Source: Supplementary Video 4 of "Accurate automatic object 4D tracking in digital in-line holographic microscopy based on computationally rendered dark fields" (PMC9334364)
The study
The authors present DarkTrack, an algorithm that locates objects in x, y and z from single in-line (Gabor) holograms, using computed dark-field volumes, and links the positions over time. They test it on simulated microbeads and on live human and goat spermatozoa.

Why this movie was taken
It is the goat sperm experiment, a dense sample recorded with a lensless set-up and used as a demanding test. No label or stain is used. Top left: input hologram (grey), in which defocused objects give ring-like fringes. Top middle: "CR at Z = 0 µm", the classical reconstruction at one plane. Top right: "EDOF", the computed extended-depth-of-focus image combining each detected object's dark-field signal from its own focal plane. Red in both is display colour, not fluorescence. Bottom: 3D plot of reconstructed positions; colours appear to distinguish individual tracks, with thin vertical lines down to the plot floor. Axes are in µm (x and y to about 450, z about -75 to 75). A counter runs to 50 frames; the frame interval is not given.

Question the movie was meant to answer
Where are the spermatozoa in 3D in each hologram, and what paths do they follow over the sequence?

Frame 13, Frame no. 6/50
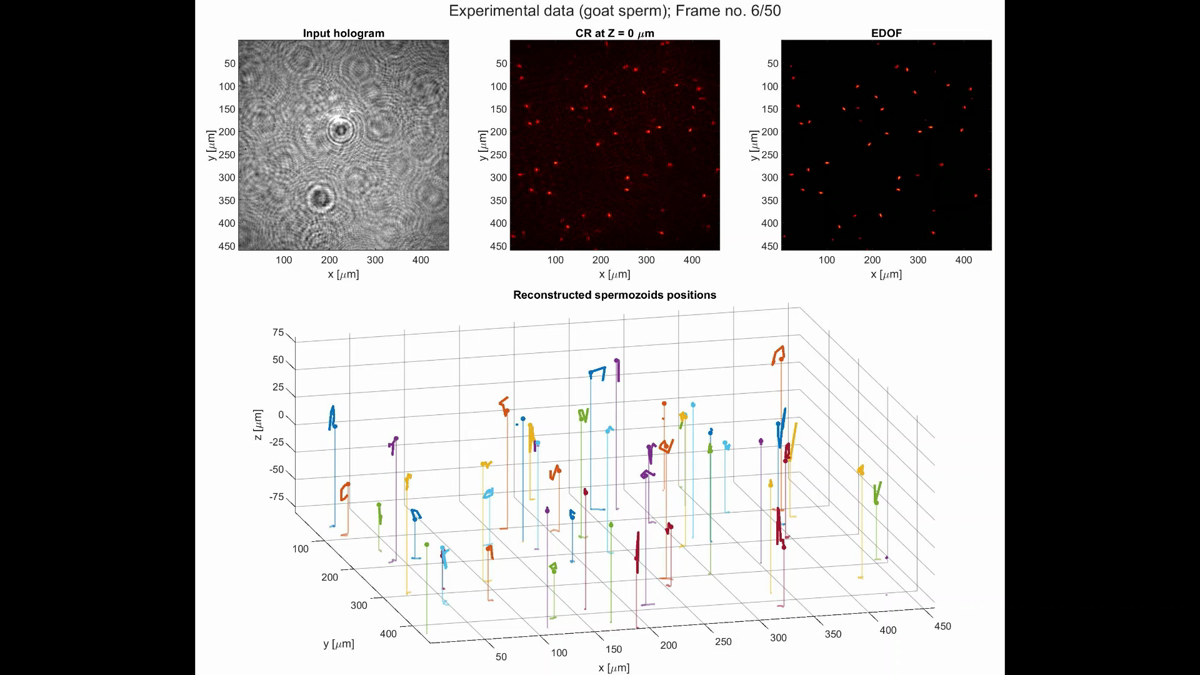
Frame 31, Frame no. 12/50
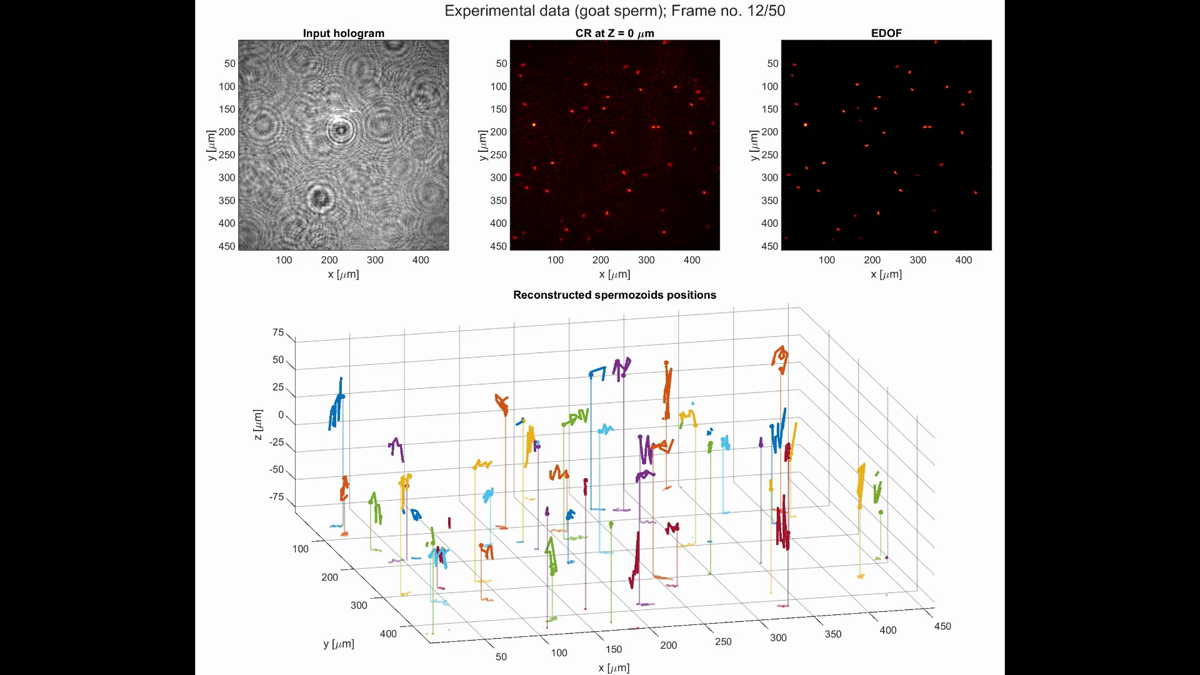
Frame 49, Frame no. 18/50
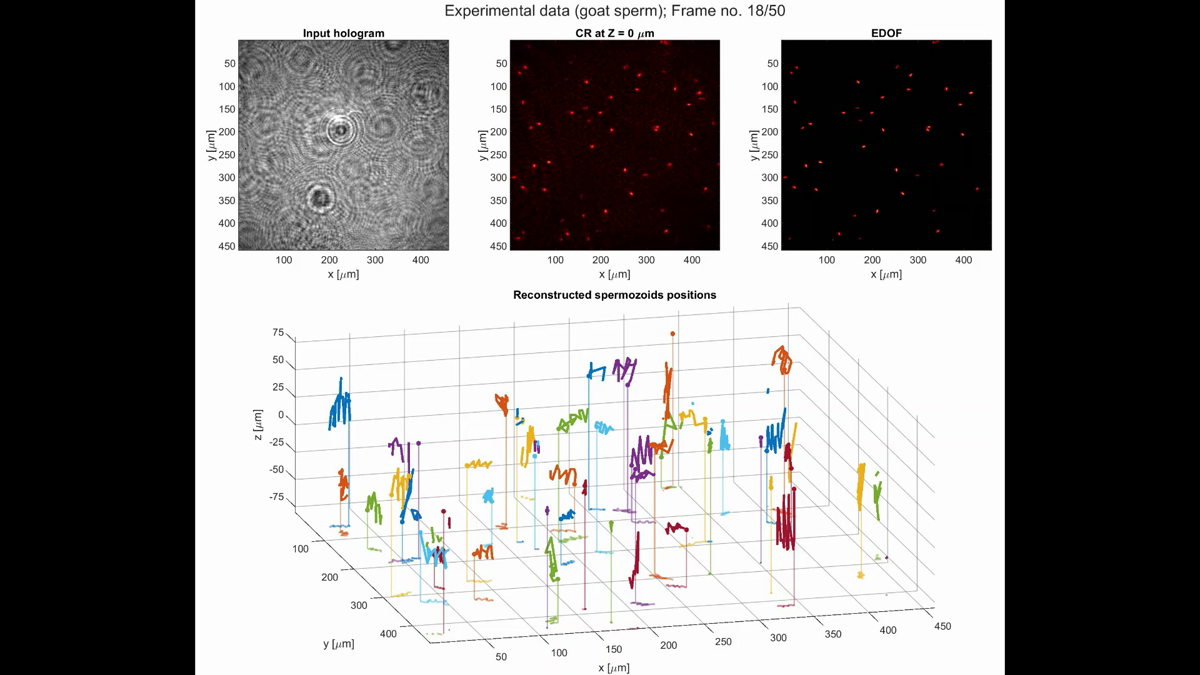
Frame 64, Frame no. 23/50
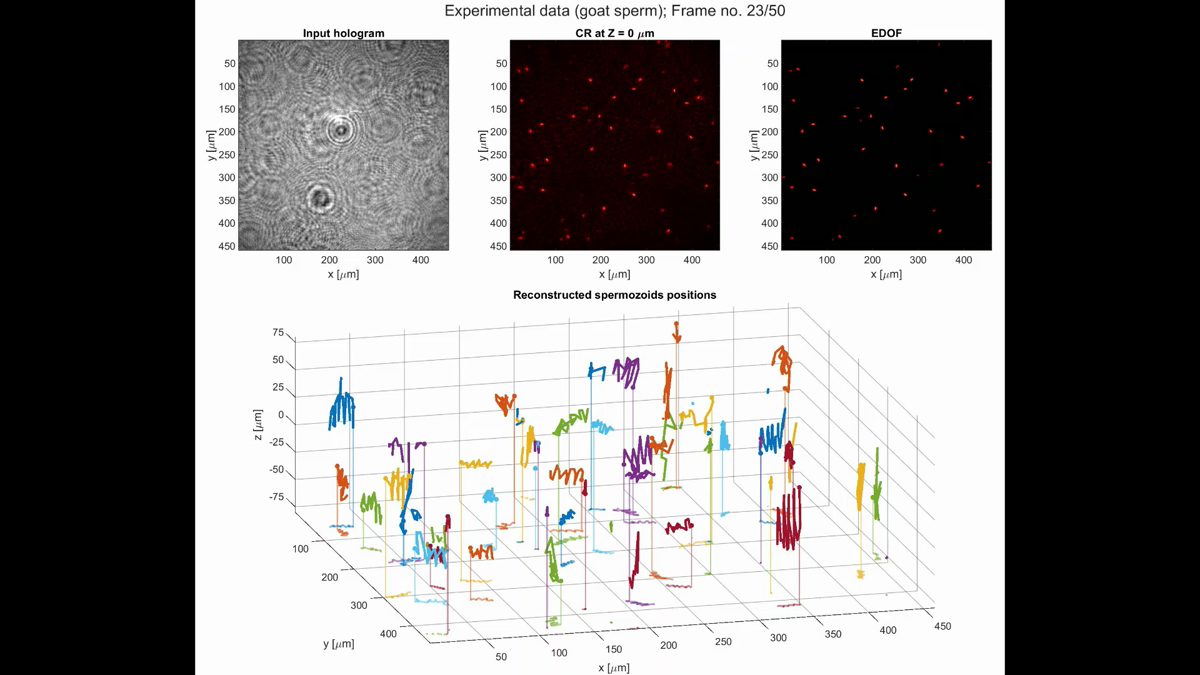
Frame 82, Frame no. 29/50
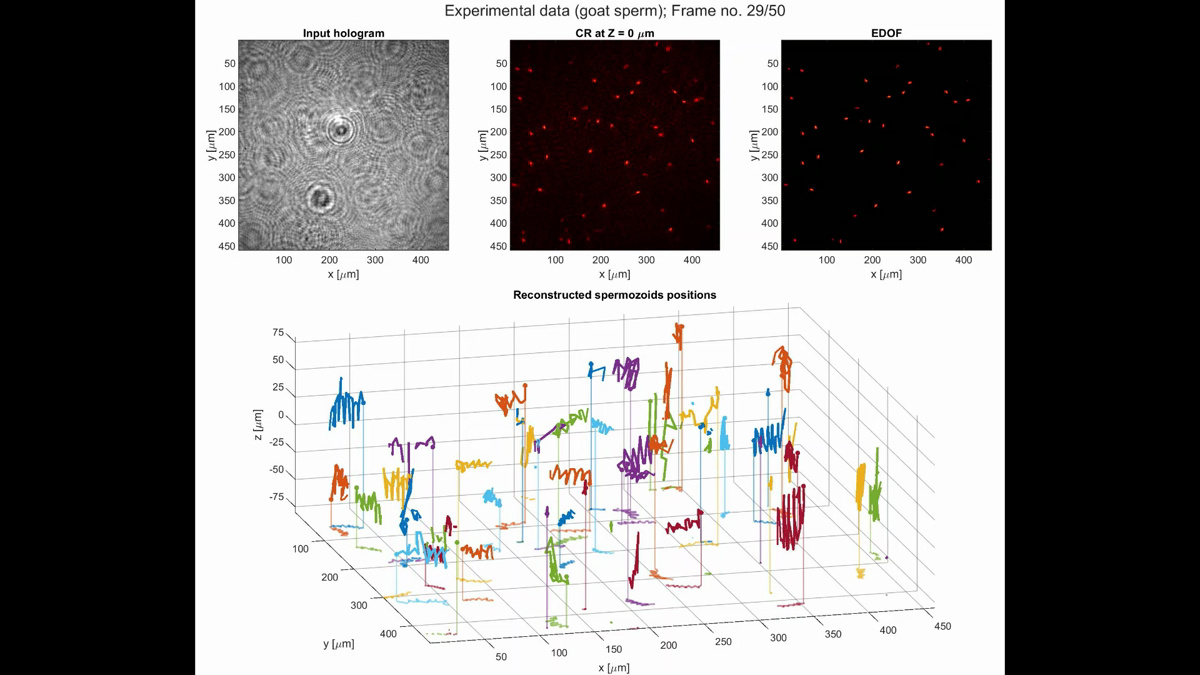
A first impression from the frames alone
Estimated depth oscillates in step with the sideways swing of the head. Seen in the frames: depth swings of about 40 to 50 µm recur every four to five steps, the period of the lateral zigzag in the tracks followed step by step. Random localisation error should not keep time with the beat. Inference: a flattened head that rolls or tilts probably changes its scattering and biases the focus estimate at each phase, so the apparent error could carry a readout of head rolling that the lateral path alone cannot give. Real vertical motion of this size within a head swing of about 5 µm is unlikely.

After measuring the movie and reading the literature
Sperm depth estimate wobbles weakly with head swing
In 9 of 25 swimming goat sperm the estimated depth rose and fell partly in time with the side-to-side swing of the head, but the synchronised part is only a few micrometres, stricter tests support it in few cells, and most of the tall depth jitter does not follow the beat.

A swimming sperm swings its head with each beat and often rolls. In this goat sperm movie the depth traces look like tall combs, and the first reader proposed that depth keeps time with the swing because a tilting flat head misleads the focus estimate.

The limits come first. The deciding tests for cause (a second view, raw holograms, a simulated tilting head) cannot be run from the movie. Swings of 40 um or more over a track occur in 0 of 25 cells. Surrogates that keep each depth spectrum find locking in 0 of 20 cells, and tests against other cells' beats in 3 of 20 and 3 of 25. These tests are hard on short tracks that share nearly one beat frequency, but they did not come out in favour.

What is seen: I tracked heads in the EDOF panel, calibrated the 3D axes, read depth from stems and markers and checked overlays. Heads swing with a period near 4.9 steps. In 14 of 25 cells the strongest depth period is within 10% of the lateral one. Depth is locked to the swing more than shuffled depth (R2 0.165 against 0.070, group p 0.003), in 9 of 25 cells individually, none after correction for 25 tests.

The locked amplitude is a median 2.9 um, about the lateral 2.7 um; about 83% of the variance is unlocked. The named cell spans 55 um early with 14 um locked, then 2.3 um while its lateral swing is unchanged.

A locked depth motion about as large as the lateral one is what a rolling or helical head could give, so the argument that it must be optical bias loses force. Bias is not excluded: 7 of 25 cells exceed 5 um locked, and brightness and elongation also follow the beat in 7 and 8 of 25. Brightness does not track depth, however (median rho 0.02), and there is no common phase. Nor is jitter a plain mark of swimming: three swimmers are as steady as the five immotile objects.

Fig 4d plots these combs and the text read does not discuss their oscillation; human paths are called spirals. Bull sperm holography already links head depth extremes with rolling. This is a weak new example of a known coordination within noisy depth estimates. The next step is the authors' shared holograms beside simulated tilting heads.

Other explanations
(a) First reader's reading, tilt or roll biasing focus: about 25% as a substantial contributor. For: EDOF brightness (R2 0.128, null 0.063; 7 of 25 cells) and spot elongation (0.137, null 0.062; 8 of 25) lock to the beat at group level; the 7 of 25 larger amplitudes; at z=0 the CR spot widens only from about 1.64 to 1.77 px over the depth range, so focus is a weak cue. Against: residual brightness does not track depth (median rho 0.02, range -0.58 to 0.44); no second harmonic; no common phase. Elongation may be just in-plane turning.
(b) Random depth noise only: about 15%. For: 0 of 20 by spectrum-preserving surrogates, 3 of 25 by cross-cell phases. Against: group shuffle p 0.003 and 14 of 25 shared periods. The shuffle null assumes white noise.
(c) Plot-reading leakage: about 5%. A 2 um y error gives about 0.5 um in depth; matters only for low-amplitude tracks. Without 3, 15 and 18 mean R2 is 0.152.
(d) Overlapping neighbour fringes, twin image or tail producing bursts such as early track 2: untested.
(e) Aliasing: frame interval not given; untested.

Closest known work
PMC6023239 (opened), the nearest: high-speed holography of mouse, bull and human sperm; head depth extremes are coordinated with rolling, read from head brightness. Same: depth and a roll-related optical signal keep time in a mammalian sperm head. Differs: z taken as real motion, other species, not lensless. Left as new: only goat sperm, and the untested idea of a beat-locked depth bias.
PMC8780948 (opened in passages): the cited lensless microscope, 3D human sperm tracks in a 100 um chamber; no depth-beat analysis in the passages read.
PMC9790903 (opened in passages): orientation along the optical axis from off-focus patterns in an optical trap; related idea, different method.
PMC10729817 and PMC4557273 (listed in searches; not opened): human sperm head rotation in 4D; helical sea urchin sperm paths by holography.

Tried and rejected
Depth extraction with strict colour matching failed on thin stems and one run ran out of memory; both replaced by a check. Second harmonic: absent. Brightness as driver of depth: no (median rho 0.02). Common phase: none. Spectrum-preserving surrogates: 0 of 20. Immotile control: 5 dim objects with raw depth SD 1.0-3.5 um, but object 33 had 18.6 um before quality control, and motile tracks 3, 15 and 18 have detrended SD of only 1.3-2.4 um, so swimming alone does not give large jitter. CR sharpness as a depth check: inconclusive. Phase against heading, turn and mean depth: listed, not formally tested. Human coil: measurement discarded.

